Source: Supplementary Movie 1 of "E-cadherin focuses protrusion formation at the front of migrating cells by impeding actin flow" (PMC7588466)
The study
The authors film primordial germ cells (PGCs), which migrate as single cells using blebs, inside living zebrafish embryos, and test what the cell-cell adhesion molecule E-cadherin does in this migration.

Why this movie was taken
It compares actin in polarized, migrating PGCs with normal or reduced E-cadherin function. PGCs express LifeAct-EGFP (shown in grey), which labels the actin network. After a title card, four segments follow one another: embryo injected with control morpholino (MO); embryo injected with e-cadherin MO, which blocks E-cadherin production in the PGCs and surrounding cells; PGCs expressing a control RNA; PGCs expressing DN E-cadherin, a dominant-negative form that interferes with E-cadherin binding between cells. Cells are turned so that the front (leading edge) is on the left. Embryos are 7-9 hours post fertilization; frames are 0.5 s apart, and the printed clock reads 24.5 s at the end of the last segment. Scale bar 10 µm.

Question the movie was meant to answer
How is actin distributed in a migrating PGC, how does it move over time, especially near the front, and does this differ between control cells and cells with reduced E-cadherin function?

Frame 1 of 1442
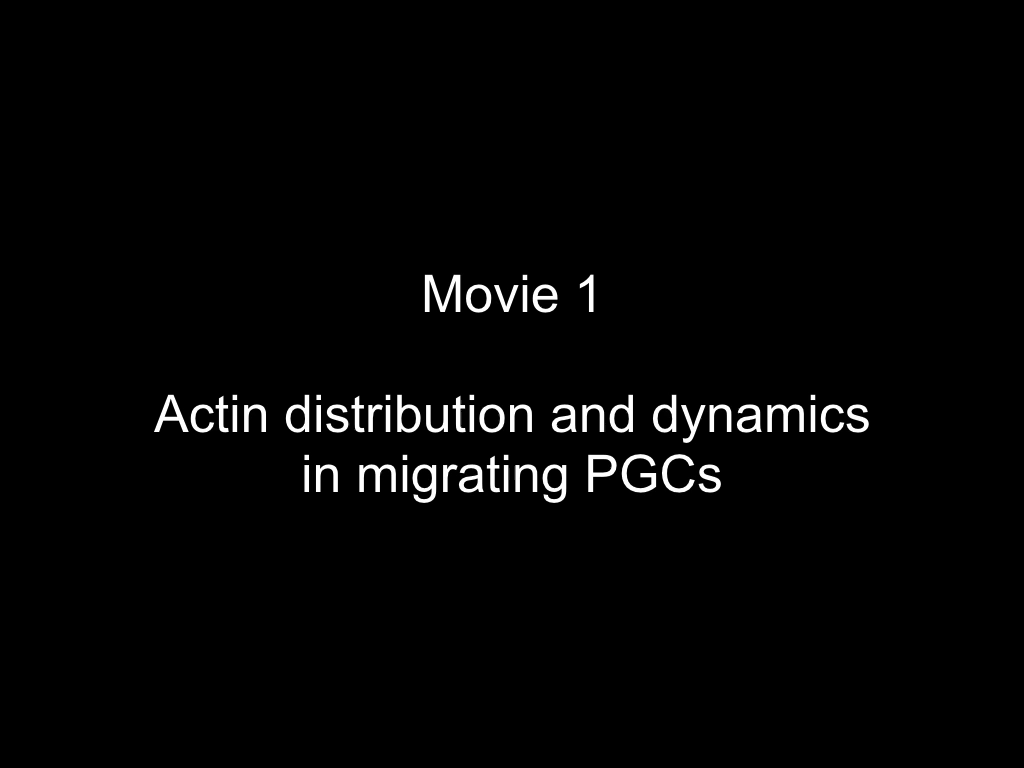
Zebrafish primordial germ cells travel singly through the embryo, guided by the chemokine Cxcl12a, to reach the site of the future gonad. From earlier work, they advance by blebbing: myosin-driven contraction of the actin cortex raises internal pressure, the membrane detaches from the cortex or tears free where the cortex is weak, and cytoplasm flows into the bulge before a new cortex assembles beneath its membrane. Actin is known to be enriched at the front, where it flows rearward relative to the cell. Such flow moves the cell forward only if it is coupled to something outside, and E-cadherin, which binds E-cadherin on neighbouring cells and connects to actin through catenins, is the candidate coupling.

The experiment weakens that link in two ways: a morpholino lowers E-cadherin in the germ cells and their surroundings, while the dominant-negative form disturbs binding by the germ cells themselves. If E-cadherin were needed to build polarity, front-rich actin should be lost. If it acts as friction on the flowing actin, as reviews of germ-cell work propose (PMC9337749, PMC8260996), front-rich actin should remain, but the flow should run faster and the front become broader and less focused.

No cell is in view yet: this opening frame is a title announcing actin distribution and dynamics, so the state of the LifeAct-labelled network cannot be judged.

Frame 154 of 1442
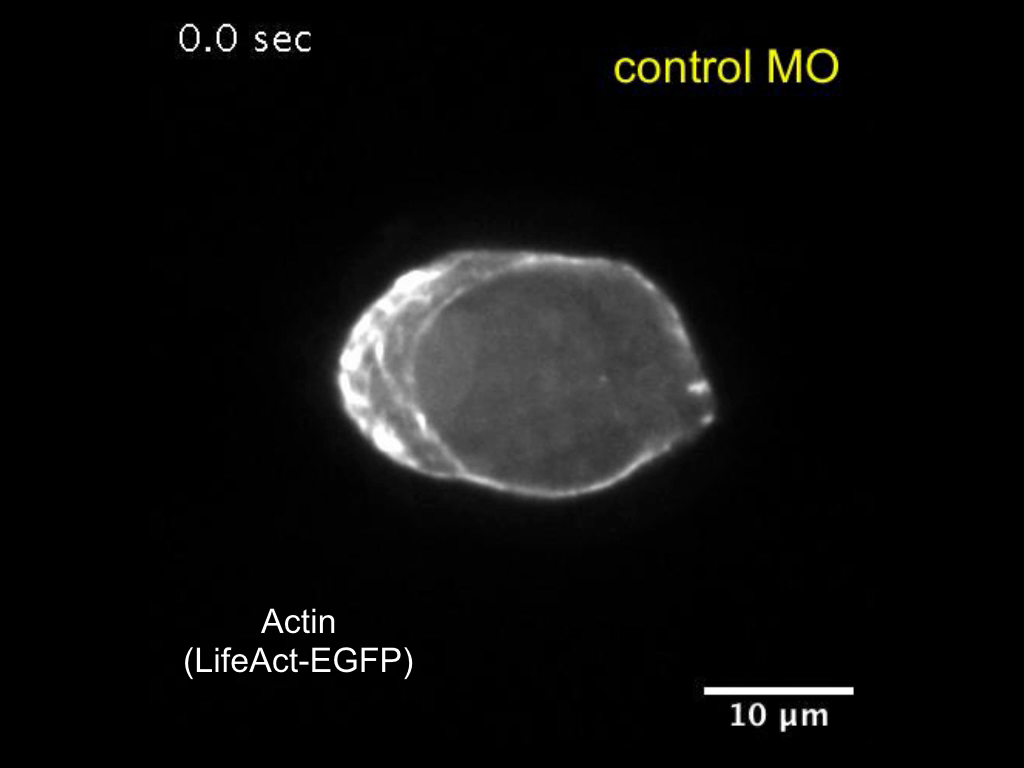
The control germ cell, about 25 µm long, is already strongly polarized: it concentrates its actin at the leading edge, while only a thin cortex lines its flanks and most of its rear. The front network is uneven, with dense LifeAct-labelled patches along the membrane and fainter strands behind them.

An arc of actin separates this front zone from the smooth, actin-poor cell body. It is probably an older cortex, left behind when the membrane pushed ahead as a bleb and a new cortex formed beneath it; several strands would then record successive blebs. Alternatively, the strands could be bundles gathered by contraction or carried back by retrograde flow, which a single time point cannot distinguish.

The rear narrows to a tip with two small actin spots, perhaps where the tail is contracting or still held by its surroundings. With E-cadherin intact, this is the baseline for the depleted cells.

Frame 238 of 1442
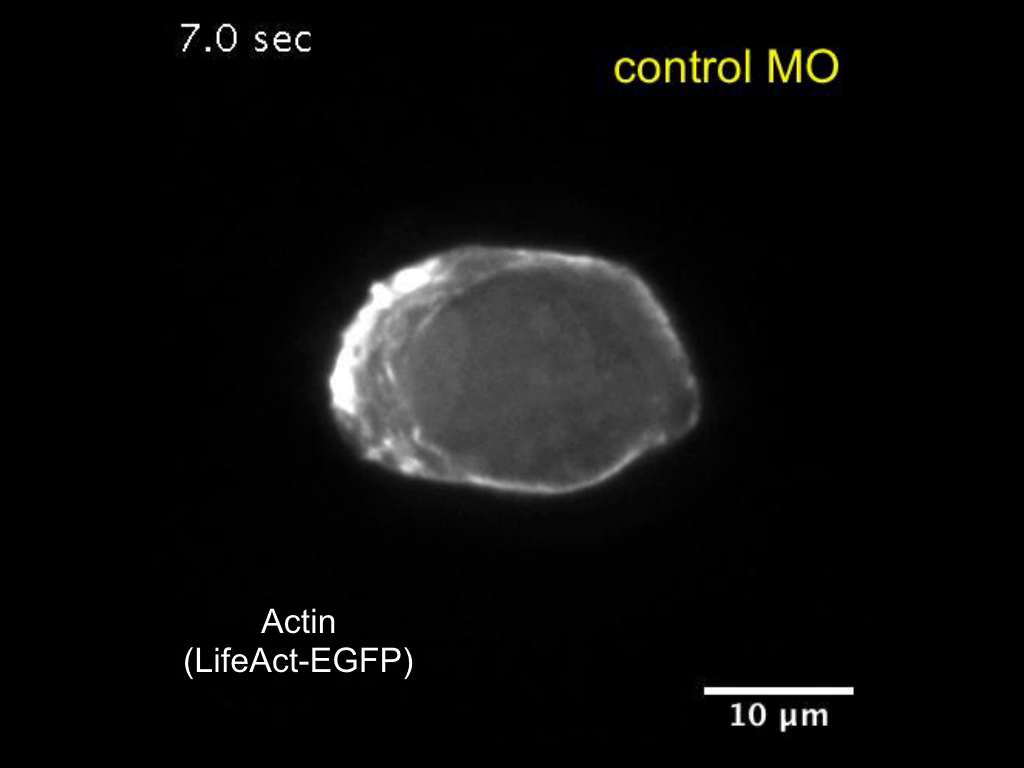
The control germ cell is rebuilding its front cortex as it moves forward. Over 7 s, separate LifeAct-labelled patches thicken and merge into an almost continuous band along the tip and one side of the leading edge, while the other side thins and breaks into small clumps. Local polymerization, contraction that draws filaments together, or both could do this. A clump on the thinning side seems to end up about 2 µm farther back, hinting at retrograde flow, though it changes shape too much to be followed with certainty.

Deeper strands behave unevenly. One between the front band and the cell body slides about 0.6 µm rearward while the body moves the other way, so it is probably carried by retrograde flow; another, near the flank, creeps slightly forward. Parts of the arc fade and fragment, probably as old cortex disassembles.

The front gains about half a micrometre, with no large actin-poor bleb, whereas the rear retracts about 1 µm as its two actin spots disappear; the cell as a whole shifts nearly 1 µm forward, which embryo drift could partly explain. Those spots may have been attachments that let go, or contractile foci that dispersed.

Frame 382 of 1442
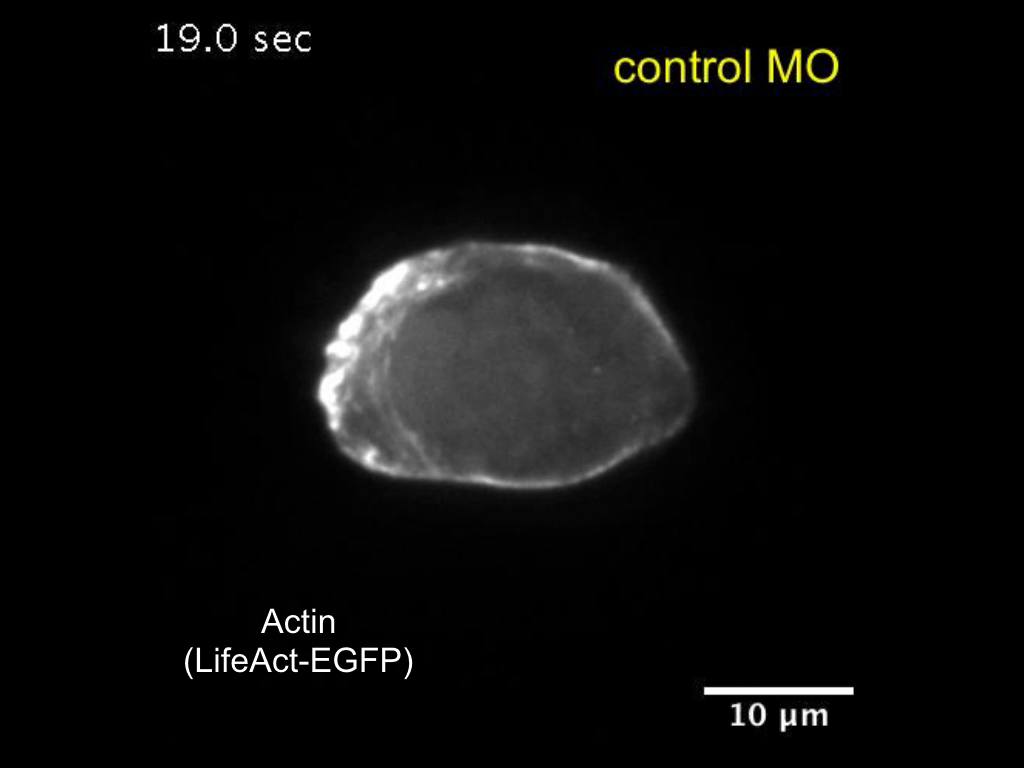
The control germ cell is now showing better evidence for rearward actin flow at its front. On the side where LifeAct was densest, a bright patch stays put until about 13 s, then slides back and inward by roughly 1 µm, dimming as it goes, while the tip creeps forward about 0.7 µm. A compact spot that condenses on the opposite side by 11 s drifts back less, about half a micrometre. Actin is therefore probably pulled rearward by contraction and disassembled on the way, while new filaments replenish the tip.

The deeper strands are only partly coupled to this flow. The one that slid back earlier moves a further 0.3 µm rearward until about 13 s, then reverses and comes forward about half a micrometre, much as the cell body does; the part of the arc near the thinner flank shifts forward, by up to about 1 µm. Flow therefore seems to weaken where the network meets the advancing body.

Meanwhile the continuous front band breaks into a row of patches, perhaps contractile clusters or contact sites. The thinner side rounds outward slightly, possibly as pressure pushes on weak cortex, though no distinct large bleb forms.

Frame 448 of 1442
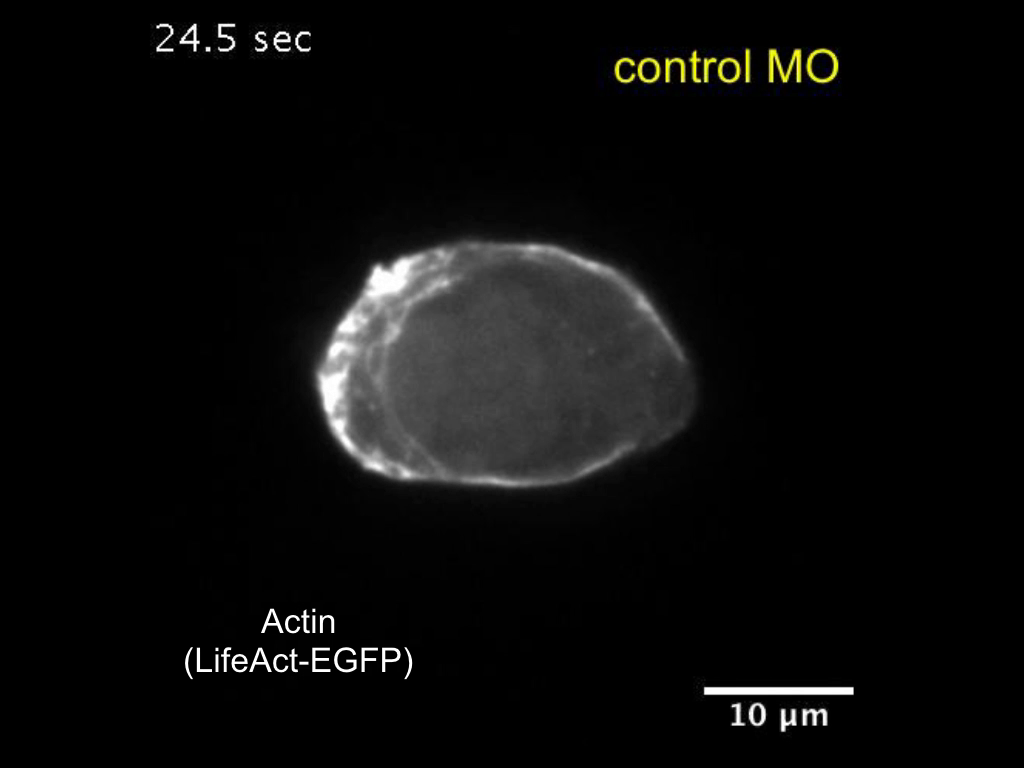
The control germ cell is reorganizing its front actin without advancing: over 5.5 s the tip and rear stay within about 0.2 µm of where they were. The thinner side of the front, earlier a patchy cortex, fills in to a nearly continuous LifeAct-rich rim, and its compact spot drifts perhaps another half micrometre rearward as it spreads and merges. New assembly probably adds to this transport, because signal also appears ahead of the spot.

On the opposite side, an elongated patch draws into a compact clump, and after about 22 s a small actin-rich point projects from it; local contraction, perhaps around a contact with a neighbour, could explain both. Tip patches become inward-pointing streaks, consistent with filaments being pulled back.

The deeper arc's paired strands resolve into one thin line, with its upper part brighter, so this network is also remodelling.

The rear cap loses much of its cortical signal, possibly by disassembly or a shift out of focus. Polarity persists throughout, giving a baseline of front-rich actin with slow, local rearward flow.

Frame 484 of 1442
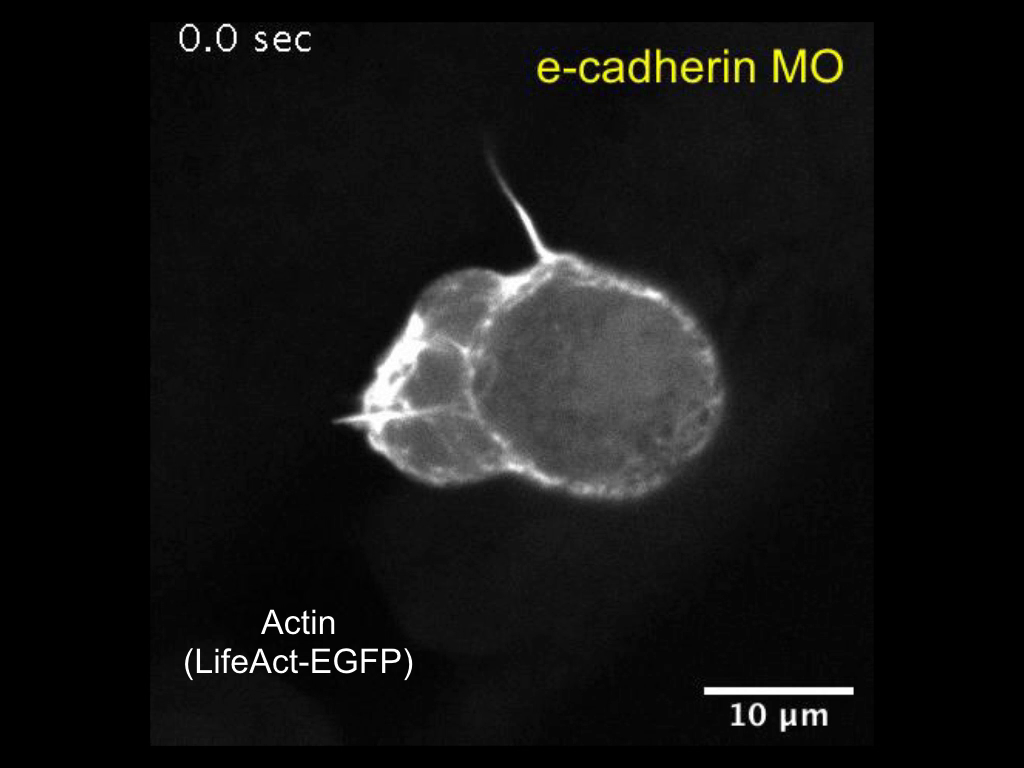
This is a different germ cell, in an embryo with reduced E-cadherin, and it still polarizes its actin: LifeAct is densest in a band at the leading edge. This argues that front enrichment does not need normal E-cadherin levels, though some protein may remain and this is one cell.

The cell builds a lobed front, unlike the smooth control. Two rounded lobes with thinner actin rims flank the dense band, probably blebs that filled where the cortex was weak. Thin actin strands divide the lobes and meet an arc at the cell body, fitting cortices left by successive blebs. At the junction the outline pinches inward beside thickened actin, perhaps a contractile neck.

An actin-rich spike about 9 µm long extends from the flank near this neck, and another bundle crosses the front and projects about 2 µm beyond it. They could be filopodia or tethers stretched from contacts. The body and rear also carry a more continuous, mesh-like cortex than the control's. Whether front actin flows rearward cannot be judged from this first time point.

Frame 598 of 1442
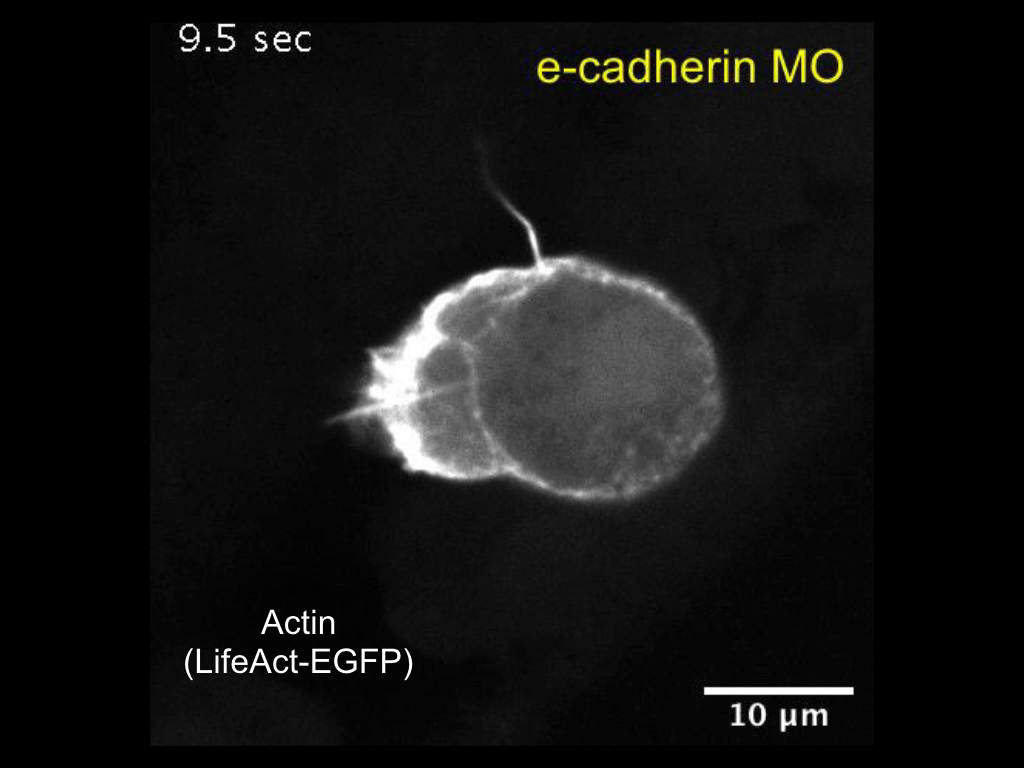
The E-cadherin-depleted germ cell keeps building actin at its front and pulls that network inward, yet it does not advance. Over 9.5 s the dense LifeAct band thickens and spreads into the thin rims of both lobes, fitting new cortex assembly and contraction beneath recently expanded membrane. The lobes flatten, one side of the front draws back roughly 1 µm, and the band's inner face shifts toward the body while the rear barely moves. Inward actin flow therefore probably persists with less E-cadherin, though thickening by local polymerization could mimic part of it.

From about 8 s, short actin-rich points appear on the band, perhaps small filopodia or retraction fibres. The deeper arc largely stays put as its strands and the thickened neck thin, again suggesting old-cortex disassembly.

The long flank spike kinks rather than straightening, arguing against a taut tether, while the frontal bundle pivots and persists.

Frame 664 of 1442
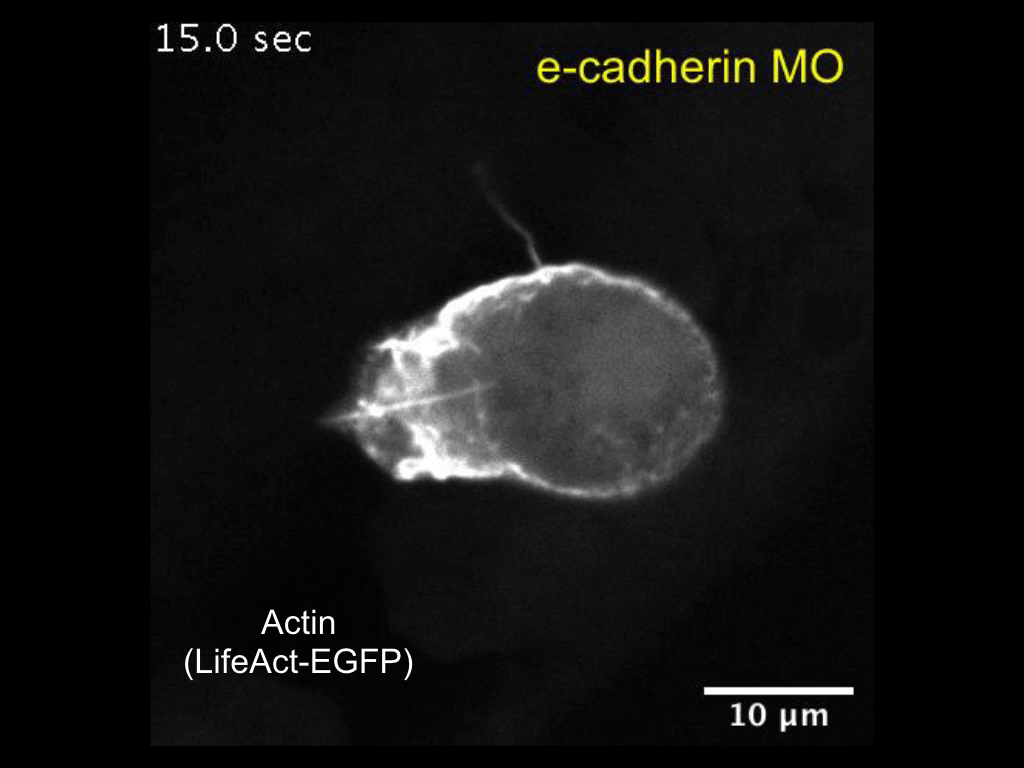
The E-cadherin-depleted germ cell has expanded a new bleb-like front and is turning its former leading-edge cortex into an internal network. A dim bulge, faintly detectable at 9.5 s, becomes distinct beside the frontal bundle by 10.5-11 s. By 15 s, thin, patchy actin rims bulges on both sides of the bundle, up to about 2 µm ahead of the old band. Membrane probably detached or the cortex opened under pressure, with new actin then assembling beneath it.

The old band does more than stay behind: on one side it moves roughly 1-1.5 µm inward while the rear stays still, then clumps at the flank. Actin features across the front move rearward at about 10 µm per minute, about three times faster than in the control-morpholino cell. This fits a flow held back less when E-cadherin is low, although it is one cell and disassembly at the band's outer face could add to the shift.

The deeper arc fades and breaks up as this newer internal network forms, supporting successive cortex turnover. The flank spike loses most of its LifeAct signal, so its filaments are disassembling or it is leaving the focal plane. The body has not followed the bulge, so protrusion has not yet produced translocation.

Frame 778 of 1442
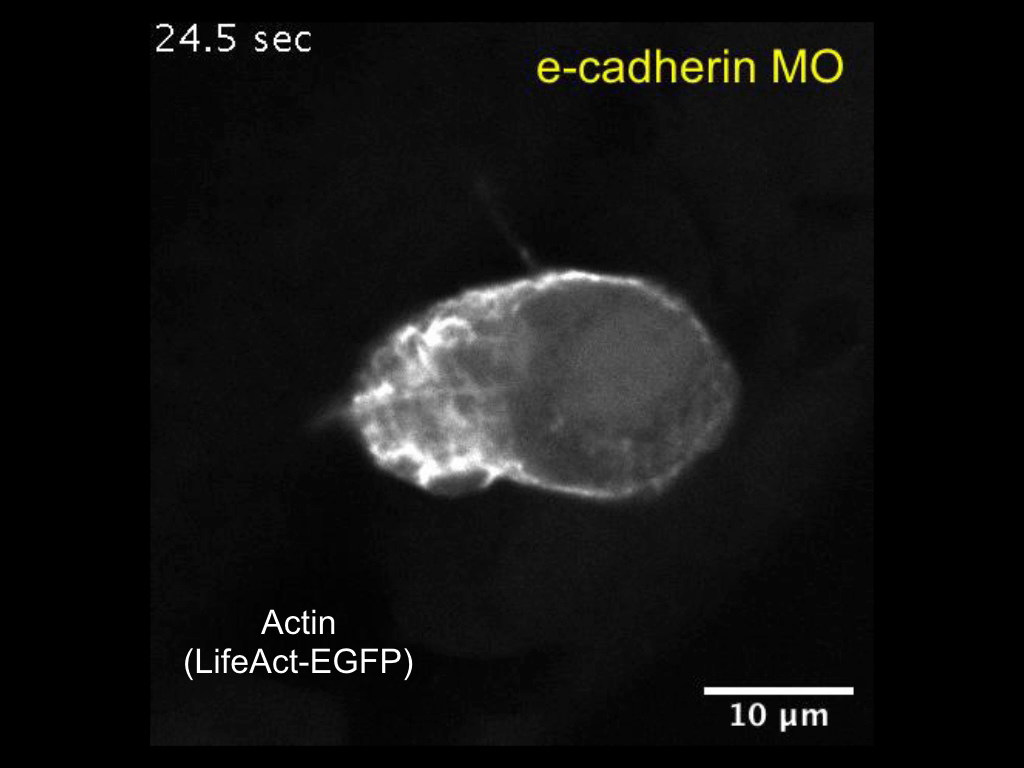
The E-cadherin-depleted germ cell is filling its recently expanded front with new actin while drawing older actin rearward. By about 19.5 s, LifeAct-rich filaments and small loops cross the formerly dim bulges, and the pinched flank smooths out, probably as pressure or membrane expansion widens the front. The clump left from the old cortex curls into a hook and slides back about 1.5 µm. A bright spot near the tip also moves back and stretches into a streak. Tip and flank spike base barely shift, so whole-cell drift cannot explain this. Retrograde flow thus persists with less E-cadherin, still at about 9-10 µm per minute.

Meanwhile the actin-poor body recedes as the front network deepens, yet the cell does not advance. The rear outline moves back by at least half a micrometre, but its cortex also blurs while the flank spike fades to a trace, so the cell may be tilting out of the focal plane rather than truly elongating. Fast flow without advance is what weak external grip would give, although the lack of advance could have other causes.

Between 23 and 24.5 s, the cell inflates a side bleb about 4 µm wide near the opposite neck. Its rim is faint and dense cortex remains at its base, so the membrane probably detached there under pressure.

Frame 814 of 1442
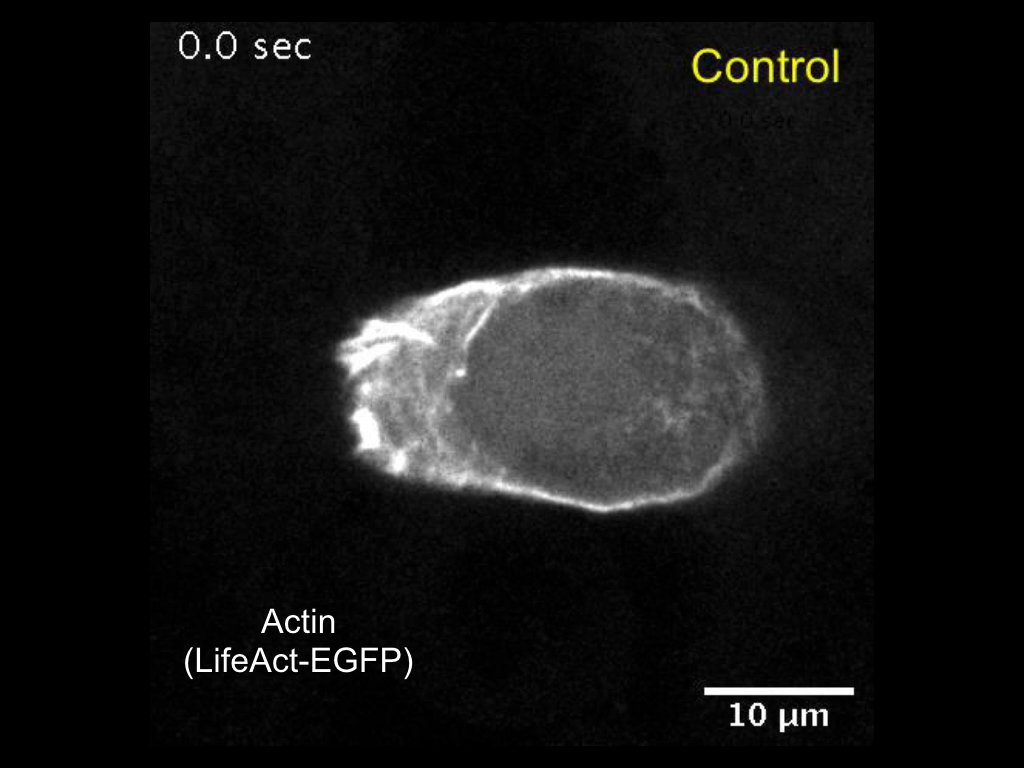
This is a new control germ cell, expressing control RNA, and it sets the baseline for the dominant-negative test; the depleted cell's side bleb cannot be followed further. With E-cadherin function intact, it is polarized much like the first control: the densest LifeAct-labelled actin lies at the leading edge, while the large cell body is actin-poor inside its cortex and the rear cortex is thin and diffuse.

At the front, the cell gathers actin into discrete structures. Thick bundles, the longest about 6 µm, run inward from one corner, and a compact patch lies near the other, with a weaker, ragged edge between them. The bundles could be filaments drawn back by contraction or folded cortex, perhaps anchored at contacts with neighbours.

A thin strand runs from the flank along the cell body and ends near a bright spot, probably a remnant of older cortex like the first control's arc. No bleb or long spike is evident, and one time point cannot show flow.

